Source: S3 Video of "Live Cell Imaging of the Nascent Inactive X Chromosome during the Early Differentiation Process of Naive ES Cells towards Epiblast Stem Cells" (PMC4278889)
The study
The authors switch female (XX) mouse ES cells from 2i plus LIF medium to FGF4 plus Activin A, which drives them towards epiblast-like cells and triggers X-chromosome inactivation. They film the cells to follow the nascent inactive X in living nuclei.

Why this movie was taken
It is one of the time-lapses used to examine Ezh2-Venus territories over time and in relation to cell division. Cells are the transgenic Z8.1 line (from HP3-10), expressing the PRC2 component Ezh2 fused to fluorescent Venus; it labels the nucleoplasm, and local nuclear accumulations are used as the marker of a nascent inactive X. In these experiments they were mixed 1 to 3 with non-fluorescent parental cells, and dead cells are common. Single grey panel, Venus channel, wide-field, 40x; maximum projection of 10 planes 1.2 µm apart. One frame every 12 min; printed clock (hours:minutes) 00:00 to 10:00, where 00:00 is 53 h 25 min after the medium switch. No scale bar.

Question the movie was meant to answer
Does the distribution of Ezh2-Venus within a nucleus change over time and in relation to cell division, and if so, how and when?

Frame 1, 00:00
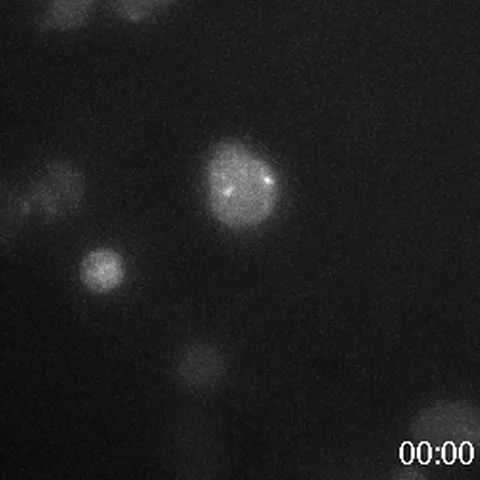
The cell in focus is partway through differentiation, and its nucleus already concentrates PRC2 at two sites, although normally only one of a female cell's two X chromosomes is silenced. Ezh2 is the catalytic subunit of PRC2, which methylates histone H3 at lysine 27. Work in other differentiating female cells shows that Xist RNA spreads along the chosen X and recruits Polycomb complexes, so the nascent inactive X becomes locally rich in Ezh2 while the rest of the pool stays in the nucleoplasm.

Here Ezh2-Venus fills a large, smooth-edged interphase nucleus, with one compact focus near its rim and a fainter, more irregular one further inside. Two foci could mean that both X chromosomes have begun inactivation, that the cell is tetraploid with two inactive Xs, or that one focus is another Polycomb-rich domain; Venus alone cannot tell these apart, and projection flattens their true depth.

Neighbouring nuclei are dim and blurred, probably out of focus or weakly expressing, and non-fluorescent parental cells are invisible. The small, round, bright body nearby is probably a dying cell with a condensed nucleus. The test now is whether these foci persist, merge or disperse, and what mitosis does to them.

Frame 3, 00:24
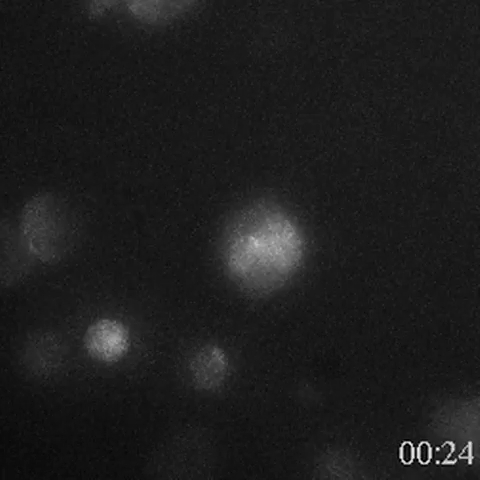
The cell is probably entering mitosis, its nuclear envelope breaking down and freeing PRC2 into the cytoplasm. At 00:12 the nucleus was still sharp-edged and held both Ezh2-Venus foci, one now against the opposite rim, as if the nucleus had turned. Twelve minutes later that boundary has gone: Venus fills a larger, rounded, soft-edged volume, with a broad brighter band across it. The band probably marks condensed chromosomes gathering towards a plate and retaining some Ezh2, though no separate chromosomes can be resolved.

Only one small bright spot remains clear, near the band. It may be an inactive-X candidate still holding PRC2 after the envelope opens; the other focus may have dispersed or be hidden in the projection. Some neighbouring nuclei have sharpened, so the focal plane has shifted and could contribute to the blur. Separating chromosome masses would confirm division.

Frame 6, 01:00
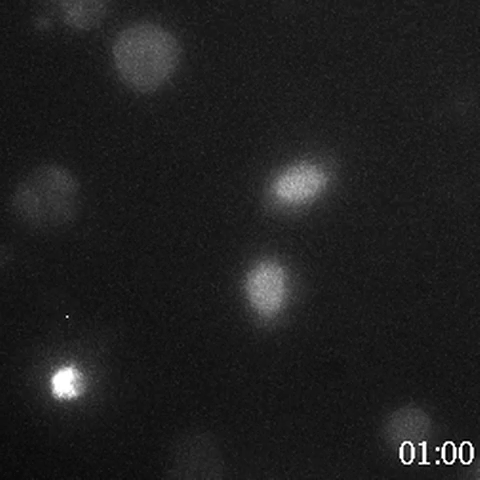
The cell has divided, confirming that it was in mitosis, and both daughters have gathered PRC2 back into nuclei without a visible focus. By 00:36 the small bright spot was lost in diffuse Ezh2-Venus, with at most a faint central band. By 00:47 the cell had stretched, with Venus brighter at both ends but still filling the space between, as expected when chromosome sets separate through shared cytoplasm. At 01:00 two compact oval nuclei stand apart, each with only a dim halo. New envelopes have probably closed and nuclear import, perhaps with chromatin binding, is drawing Ezh2 back in.

The inactive-X candidates therefore lose their visible Ezh2 enrichment through division. Ezh2 may have left the X, or a remnant may be masked by the soft focus and densely filled small nuclei. This does not show loss of silencing. In female pre-B cells, Xist RNA leaves the inactive X by anaphase and PRC2 is not enriched on it in metaphase, yet H3K27 methylation stays (PMC12431858); that mark, not labelled here, could help recruit PRC2 again.

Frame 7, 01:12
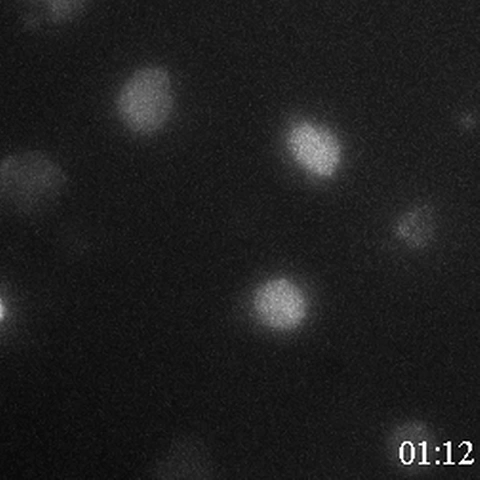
The daughters are moving apart in early G1, and neither has rebuilt a visible PRC2 focus. Over 12 minutes the gap between their nuclei widens clearly, probably as the two cells spread and crawl away from each other. Both nuclei have turned or changed shape: one is now nearly round, and the other's long axis points in a new direction. They look slightly larger and crisper-edged, which fits chromatin decondensing and continued import through new envelopes, although rotation or focus could account for so small a change.

Ezh2-Venus is evenly grainy across both nuclei, with no patch standing out from the noise. Sharper edges make defocus a weaker explanation for the missing foci, so Ezh2 has probably not yet concentrated again on the X. Small or weak enrichments could still be hidden in the bright nucleoplasm.

Neighbouring nuclei also shift and reshape, so movement is not peculiar to the daughters. The presumed dying cell has drifted almost out of view, consistent with loose attachment.

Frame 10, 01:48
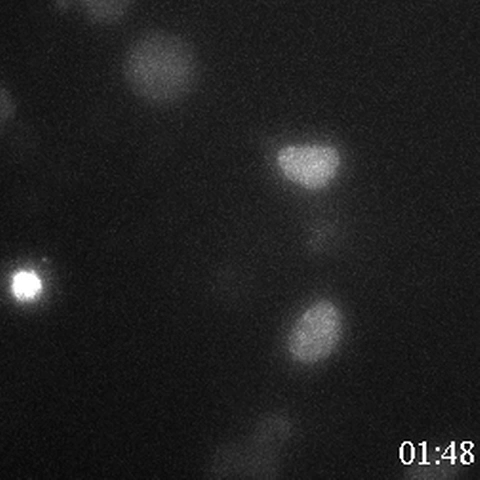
The daughters remain in early G1, about 50 minutes after their nuclei reformed, and neither has rebuilt a visible PRC2 focus. Ezh2-Venus is still grainy but even across both, and no bright grain persists. The nuclear edges are sharp, so either Ezh2 has not gathered again on the X or its enrichment is too weak to stand out.

Both nuclei are being reshaped more than enlarged: one has flattened along one side into a rounded wedge, and the other has lengthened from round to oval. The cytoskeleton is probably pulling or pressing on them as the cells spread and move. Their separation now fluctuates rather than steadily widening.

A neighbouring nucleus has become a larger, round, diffuse volume by 01:36 and stays so, much as the mother did at 00:24. That cell may be entering mitosis, or it may have left focus. The presumed dying cell is back in view, intensely bright with a tiny speck beside it, consistent with apoptotic condensation and fragmentation.

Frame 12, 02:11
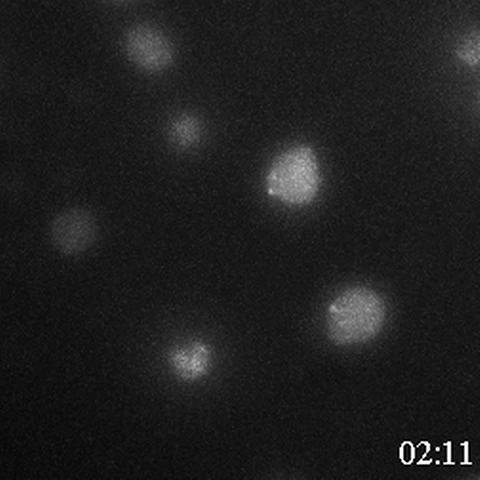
Both daughters now appear to be concentrating PRC2 again, about 70 minutes after their nuclei reformed. At 02:00 neither held a distinct Ezh2-Venus focus; by 02:11 each has a small bright one at its nuclear edge, with a possible fainter second beside it in one daughter. Xist RNA on the same X in each sister is probably recruiting PRC2 back from the nucleoplasm. Near-simultaneous appearance in both sisters argues against noise, but the nuclei have also rounded and turned, which could have exposed weak foci already present. Persistence will be the test, and whether both of the mother's sites return remains open.

The neighbour that had become large and diffuse has probably divided: by 02:00 two smaller nuclei lie near its former position, and they remain at 02:11, supporting mitosis over simple defocus. The intensely bright dying cell is gone from its place, and the dimmer, grainy body now nearby cannot be traced securely to it.

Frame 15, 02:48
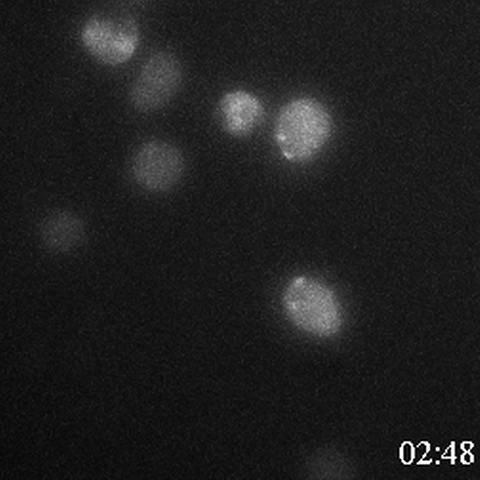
Each daughter has now rebuilt two PRC2 foci, so both of the mother's sites seem to have been inherited. Two Ezh2-Venus spots are visible in one daughter by 02:24 and clearly in both by 02:36, and both pairs are still there at 02:48, about 110 minutes after the nuclei reformed. Their persistence while the nuclei stretch, turn and round up again makes noise or a chance exposure unlikely. The brightness of single spots still fluctuates, probably with depth and rotation.

In each nucleus the pair lies near one edge, where inactive X chromosomes often sit in other cells. Matching pairs in sisters suggest that a memory on particular chromosomes, perhaps continuing Xist expression or H3K27 methylation, guides PRC2 back. Two inactivating Xs, tetraploidy or a non-X Polycomb domain all remain possible.

A small, grainy, compact body has moved beside one daughter; its rapid displacement suggests a loosely attached, perhaps dying cell.

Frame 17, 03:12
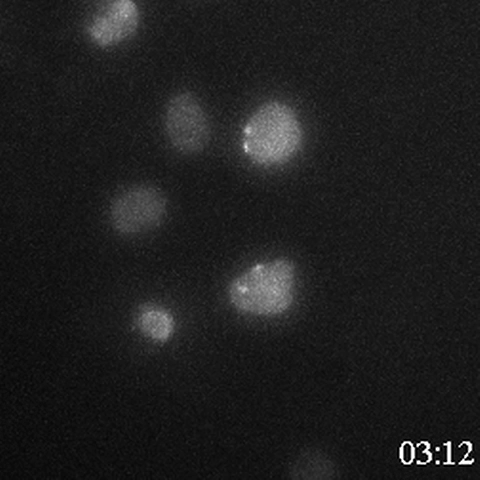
Both daughters hold their two PRC2 foci through strong nuclear deformation, so about 130 minutes after the nuclei reformed these look like stable chromatin domains rather than passing clusters of Ezh2. In the daughter with the rim-hugging pair, the two foci swing along with the nuclear edge while keeping roughly the same spacing, as expected if they are carried on chromatin near the envelope while the nucleus rotates. The sister's nucleus bends into a crescent at 03:00 and opens into a broad wedge by 03:12; its foci come closer together, then regain about their earlier spacing, one at the edge and one further in.

The foci stand out more crisply at 03:12, perhaps through continued PRC2 recruitment, though depth and focus could also explain this. Such bending fits pliable, lamin-A-poor nuclei, known from other ES cells, under cytoskeletal load.

The compact body has left the first daughter's side; one now near the sister may be the same loosely attached cell, but the jump is too large to trace.

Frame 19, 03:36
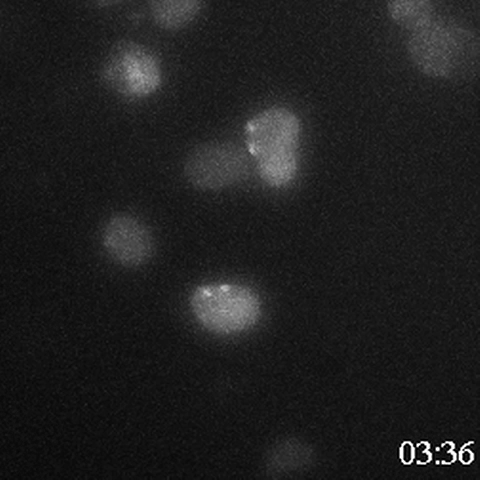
The two PRC2 foci in each daughter survive another round of nuclear reshaping, now about 2.5 hours after the nuclei reformed, which strengthens the case that they sit on lasting chromatin domains. One daughter's round nucleus lengthens and becomes indented on the side where a dim neighbouring nucleus has moved against or across it. Its two Ezh2-Venus foci stay at that edge and spread apart by 03:36, as if the stretching chromatin or envelope carries them. Cell crowding may cause the dent, but projection cannot prove contact. In the sister, the wedge becomes a smooth oval and the pair draws closer, ending near the same rim; rotation could produce much of that change.

A compact, bright neighbour holds Venus unevenly. Part of its outline is much brighter than the rest, as it has been since 02:48, and this part sits at a different side in successive frames, appearing as a bright central patch within a halo at 03:36. Such tumbling suggests a rounded, poorly attached cell with abnormal, perhaps dying, chromatin rather than a newly started mitosis, though the last view resembles the mother at 00:24. The compact body has gone by 03:24, consistent with loose attachment.

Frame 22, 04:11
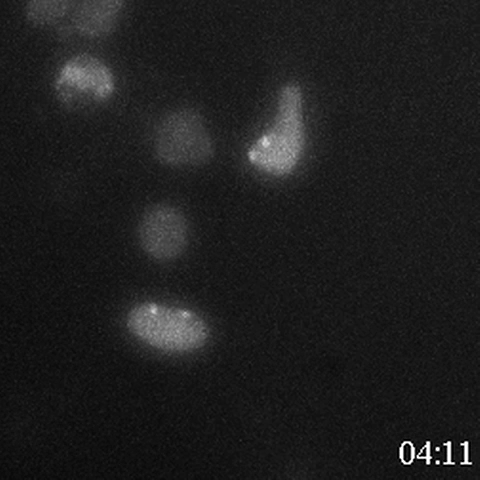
About three hours after division, both daughters still hold their two PRC2 foci, even through the most extreme nuclear deformation so far. One nucleus lengthens into an indented rod by 04:00, then within 12 minutes becomes a teardrop with a narrow tail. Its Ezh2-Venus foci stay along one edge until then, but end in the broad part, one at the rim and one further in. The cytoskeleton is probably squeezing or pulling the nucleus as the cell moves. The dim neighbour has drawn away by 04:11, so crowding by that cell is unlikely to explain this latest shape.

The sister's nucleus becomes a longer oval. Its foci stay near the same rim but end clearly further apart, proportionally more than the nucleus lengthens, so rotation or local chromatin movement probably adds to the stretch.

The patchy neighbour keeps its compact size and uneven Venus, and its bright part keeps turning, forming an irregular cap at 04:11. It has looked like this for over 80 minutes without dividing, whereas the mother stretched about 23 minutes after her boundary opened, so a dying or abnormal cell is now more likely than mitosis.

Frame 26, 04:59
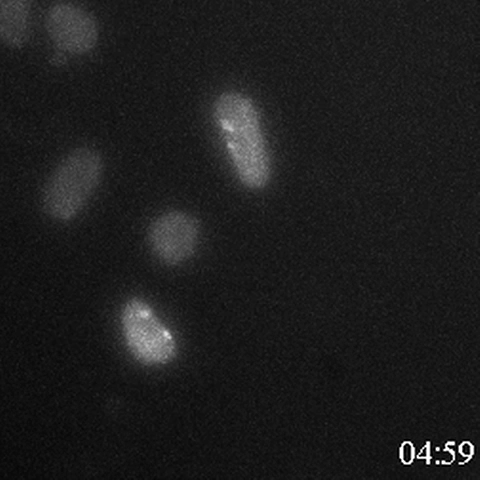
The two PRC2 domains now persist about four hours after the daughter nuclei reformed, while the nuclear shapes around them keep changing. The teardrop nucleus recovers to a rod by 04:24 and then largely holds that form, so its narrow tail was a brief, reversible deformation. Its Ezh2-Venus foci return to one long edge, consistent with attachment to peripheral chromatin, though projection cannot prove it. The sister's nucleus shortens and turns, and its pair turns with it. By 04:59 each nucleus seems to hold one broader, irregular focus and one more compact one, recalling the mother's unequal pair; perhaps the domains differ in chromatin spread or PRC2 load, but depth could also produce this.

The dim neighbour travels about two nuclear diameters away from the rod-shaped nucleus, lengthening on the way, which fits active crawling.

The patchy neighbour keeps reorienting without dividing through 04:48, then is gone by 04:59. This abrupt loss further favours a dying, loosely attached cell that detached.

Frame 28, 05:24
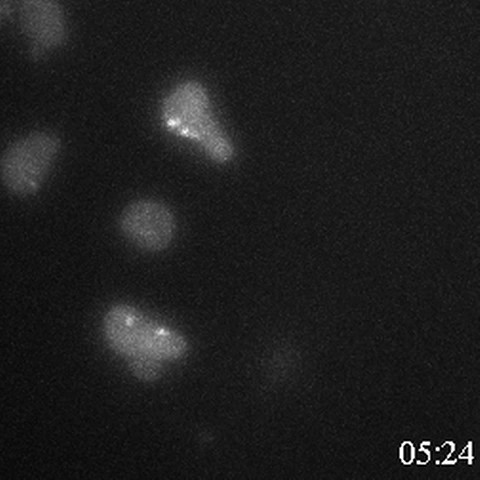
Both daughters keep their two PRC2 domains through another bout of nuclear deformation, nearly 4.5 hours after their nuclei reformed. The rod-shaped nucleus first bends, then by 05:24 regains a broad head and narrow tail, so this deformation recurs. Its Ezh2-Venus foci stay along the concave edge at nearly constant spacing. The foci stand out more strongly in both daughters than at 04:59, the brightest rising from about 1.8 to 2.25 times the surrounding nucleoplasm, perhaps through more PRC2 loading or chromatin compaction; better focus remains possible. The tail trails as the nucleus shifts, as might happen when a crawling cell drags it, but several neighbours shift the same way, so field drift may contribute.

The sister's nucleus rounds up, then spreads into a three-lobed shape while its Venus dims, suggesting flattening; its dimmest lobe could instead be an overlapping nucleus. Its foci hold their spacing while it is round, then move about a fifth further apart as it lengthens, so the chromatin between them probably stretches with the nucleus.

The dim oval neighbour now shows a small bright spot near its edge, possibly its own PRC2 focus, but one frame cannot show persistence.

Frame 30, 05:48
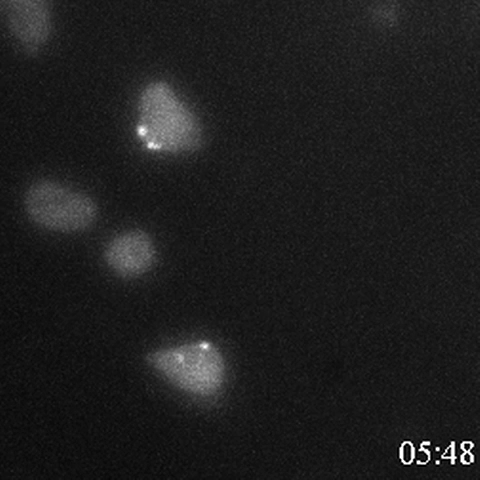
Both daughters carry their two PRC2 domains through rapid nuclear reshaping, nearly five hours after their nuclei reformed. In the tailed nucleus, the tail thins and bends, then is drawn in within 12 minutes, leaving a blunt wedge. Its Ezh2-Venus foci stay close together at one corner of the rim, so that peripheral chromatin moves little relative to its local edge. Both now exceed twice the surrounding nucleoplasm, a level held for three frames through large shape changes, which makes gradual PRC2 build-up more likely than a passing change of focus. One focus now looks like a short streak, perhaps an extended territory seen side-on.

The sister stretches into a bent rod, then shortens to a pointed wedge. Its foci move apart and back together with nuclear length, so the chromatin between them probably deforms elastically; rotation could contribute. Its brighter focus is also stronger than an hour ago. The third lobe vanished without leaving a separate nucleus, which favours a retracted protrusion over an overlapping nucleus.

The sisters shift in different directions, so cell movement rather than field drift dominates. The oval neighbour moves beside the round one. Its edge spot can still be made out at 05:36 but not clearly at 05:48, so a weak focus remains possible.

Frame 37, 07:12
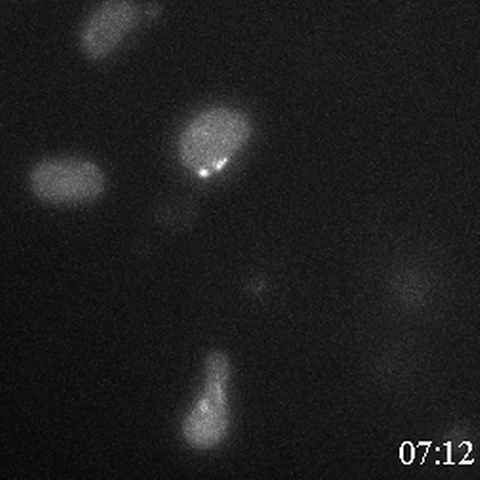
Both daughters have now carried their PRC2 domains for just over six hours since their nuclei reformed, but one sister's pair has become harder to see. In the other sister, the nucleus lengthens to an oval by 06:24, then broadens and rounds. Its two Ezh2-Venus foci remain bright neighbours on the same stretch of rim, one compact and one often streak-like, as expected of lasting peripheral chromatin.

The sister with the fading pair rounds up, elongates and draws out a tail by 07:00. Twelve minutes later its broad and narrow ends have swapped while the nucleus stays in nearly the same place. The nucleus may have squeezed through a tight spot into its own tail, or flipped over. Only a faint spot and a streak towards the neck remain, so stretching, depth or real PRC2 loss could explain the fading.

The round neighbour shrinks beside a patchy body at 06:00, then leaves only a dim ghost from 06:12. This is probably death with Venus leaking out, though defocus could contribute.

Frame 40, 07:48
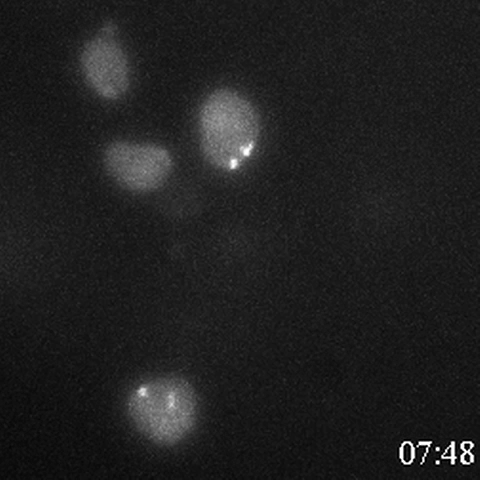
The daughter whose pair had faded shows both PRC2 domains clearly again, nearly seven hours after the nuclei reformed, so lasting PRC2 loss is no longer a good explanation. Its nucleus pulls in the tail and rounds up by 07:23, and two Ezh2-Venus foci reappear at once. They then stand further apart, one compact at the rim and one streak-like further in. The stretched shape or its depth probably hid them, though brief unbinding and rebinding of Ezh2 cannot be excluded.

In the sister, the nucleus lengthens and turns, and its bright pair turns with the rim at roughly constant spacing. One focus is now irregular, with a small side lobe, perhaps an extended chromatin territory seen from a new angle.

The oval neighbour crawls towards this sister. Another neighbour shows a faint rim spot at 07:23 and 07:36, at different places on its turning nucleus, but no longer clearly at 07:48, so it is only a tentative PRC2 focus.

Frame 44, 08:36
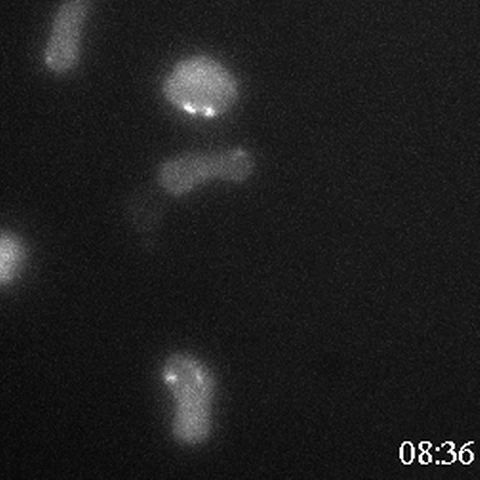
Both daughters still hold their two PRC2 domains, now more than seven and a half hours after their nuclei reformed, with no sign of a new division. In the sister with the bright pair, the nucleus swaps its long axis by about a quarter turn and rounds up, yet the two Ezh2-Venus foci stay neighbours on one stretch of rim. The outline is probably being remoulded around peripheral chromatin that moves little relative to its local edge. Its nucleoplasm also brightens as it rounds, probably because a thicker nucleus projects more Venus.

The other sister's nucleus lengthens steadily and is waisted by 08:36, with both foci kept in one end, on opposite sides. Both foci dim at 08:12 and 08:24, the streak-like one most, then strengthen again, fitting changes in depth or angle better than lasting PRC2 loss.

The oval neighbour slides past the first sister and also becomes waisted, as if squeezed while crawling. A faint spot at its leading end at 08:12 is still there at 08:36; this nucleus also showed an edge spot at 05:24, which makes a weak PRC2 focus more plausible. The neighbour whose rim spot was lost at 07:48 shows it again at 08:00 and 08:36, favouring a real focus. A bright, blurred cell now enters view, its state unreadable.

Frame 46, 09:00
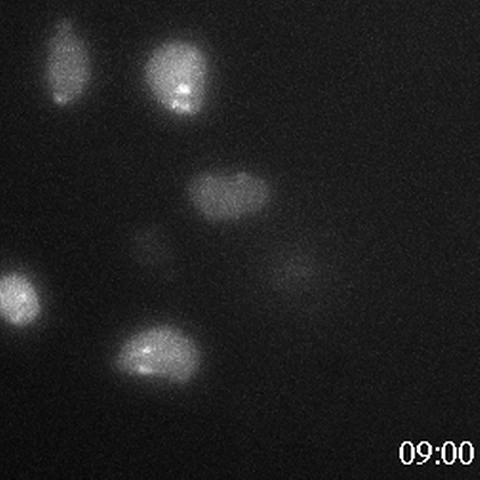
Both daughters keep their two PRC2 domains about eight hours after their nuclei reformed, but the first sister's pair no longer lies side by side along the rim. As its nucleus turns and becomes egg-shaped, one Ezh2-Venus focus comes to sit inside the outline while the other stays at the edge as a broader, beaded patch. Rotation could place the inner focus over the upper or lower envelope, so detachment from the periphery need not be involved.

The other sister's waisted nucleus folds into a bean by 08:48, then compacts into a dome with its long axis turned. Its foci stay in one end and turn with it, drawing closer, as expected if they are carried on chromatin, though tilt would also shorten their spacing.

The crawling oval neighbour loses its waist, so that squeeze was reversible, and its faint edge spot is still just visible. The other neighbour again carries its single spot, now at the narrow tip. Having been seen repeatedly since 07:23 while the nucleus turned and changed shape, this is probably a genuine PRC2 focus, and it shows that not every cell here carries an obvious pair. The bright entering cell resolves into a compact, smooth-edged nucleus, favouring interphase over fragmentation.

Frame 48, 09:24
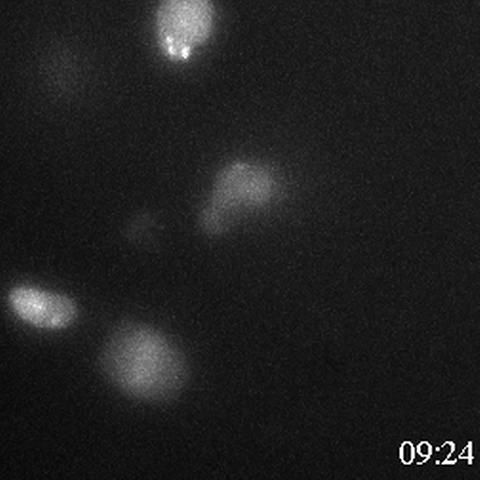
The lower sister may be entering its own mitosis, about 8.4 hours after its nucleus reformed, while the other stays in interphase. Its PRC2 foci are no longer distinct by 09:12, though the nucleus still has a fairly clear, notched edge. By 09:24, Ezh2-Venus fills a larger, rounder, dimmer volume with a soft edge and a slightly brighter centre, much like the mother at 00:24. The adjacent bright nucleus remains crisp, so the whole field has not lost focus, but this cell could have lifted out of the focal range by itself. Chromosome separation would decide it. If this is mitosis, the foci faded before the nuclear boundary did, earlier than in the mother.

The first sister shows both foci together at the rim again as it moves partly out of view, supporting rotation over detachment from the periphery.

The neighbour with the single tip focus abruptly fades to a dim haze, through defocus, detachment or death. The crawling oval neighbour draws out a tail and keeps a faint edge spot on its broad part. The bright newcomer elongates and holds a bright inner patch and a smaller spot near its edge, possible PRC2 foci.

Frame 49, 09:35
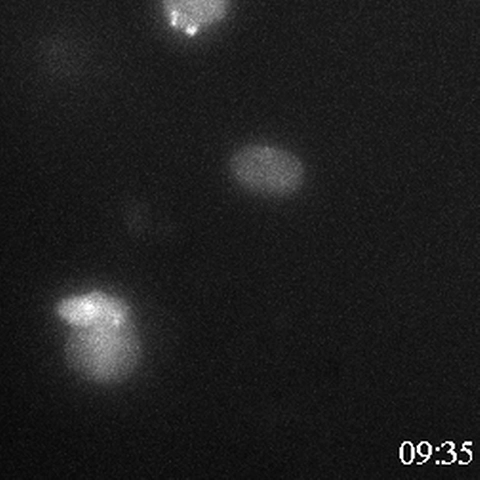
The lower sister stays in its diffuse state, so mitosis remains the likely reading but is still unproven. Ezh2-Venus again fills a rounded, soft-edged volume without PRC2 foci. A faint lengthwise brighter zone could be condensed chromosomes, but no plate or separating masses can be made out. The mother took about 23 minutes to go from this state to stretching, so the lack of division after 11 is not evidence against it. The volume looks somewhat smaller and brighter, though a bright neighbour now lies against or across its upper end and adds glare.

That neighbour has crawled in and bent into a cap-like shape while the rounded cell also shifted towards it. Its broad bright patch and smaller edge spot keep their order across both frames, making PRC2 accumulations plausible, though overlap complicates the edge spot.

The first sister keeps its rim pair, one focus slightly elongated, as it leaves view. The crawling neighbour has drawn in its tail and become a smooth oval, another quickly reversible deformation; its edge spot is now barely above the grain.

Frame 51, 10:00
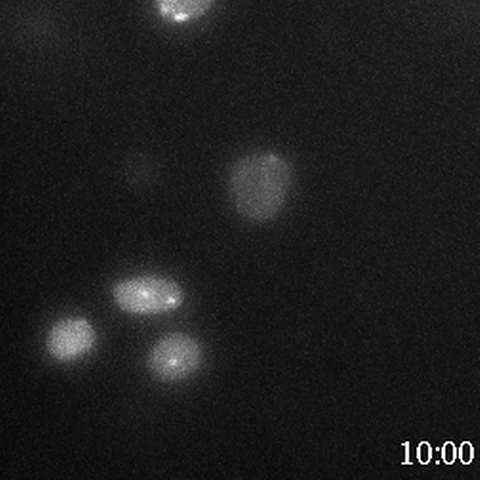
The lower sister has divided, confirming that it was in mitosis; its nuclear cycle took just under nine hours. By 09:48 the diffuse Ezh2-Venus has split into two smaller, soft-edged masses on either side of the bright neighbour, and by 10:00 both are compact, round nuclei. PRC2 has returned to the nuclei within about 25 minutes, as in the first division.

One granddaughter already shows a small bright focus, standing well above the grain, whereas the first daughters took about 70 minutes after their nuclei reformed. PRC2 may be recruited back faster here, or a remnant kept through mitosis may simply be exposed, but one frame cannot show persistence. Its sister is evenly grainy, through delay, depth or a real difference.

The first sister remains in interphase with its rim foci, so the sisters' cycles have drifted apart. The bright neighbour, now clear of overlap, keeps an inner and an edge focus, strengthening that PRC2 reading. The crawling neighbour shows its edge spot more clearly at 09:48 and 10:00; seen on and off since 08:12, it is probably a single PRC2 focus.

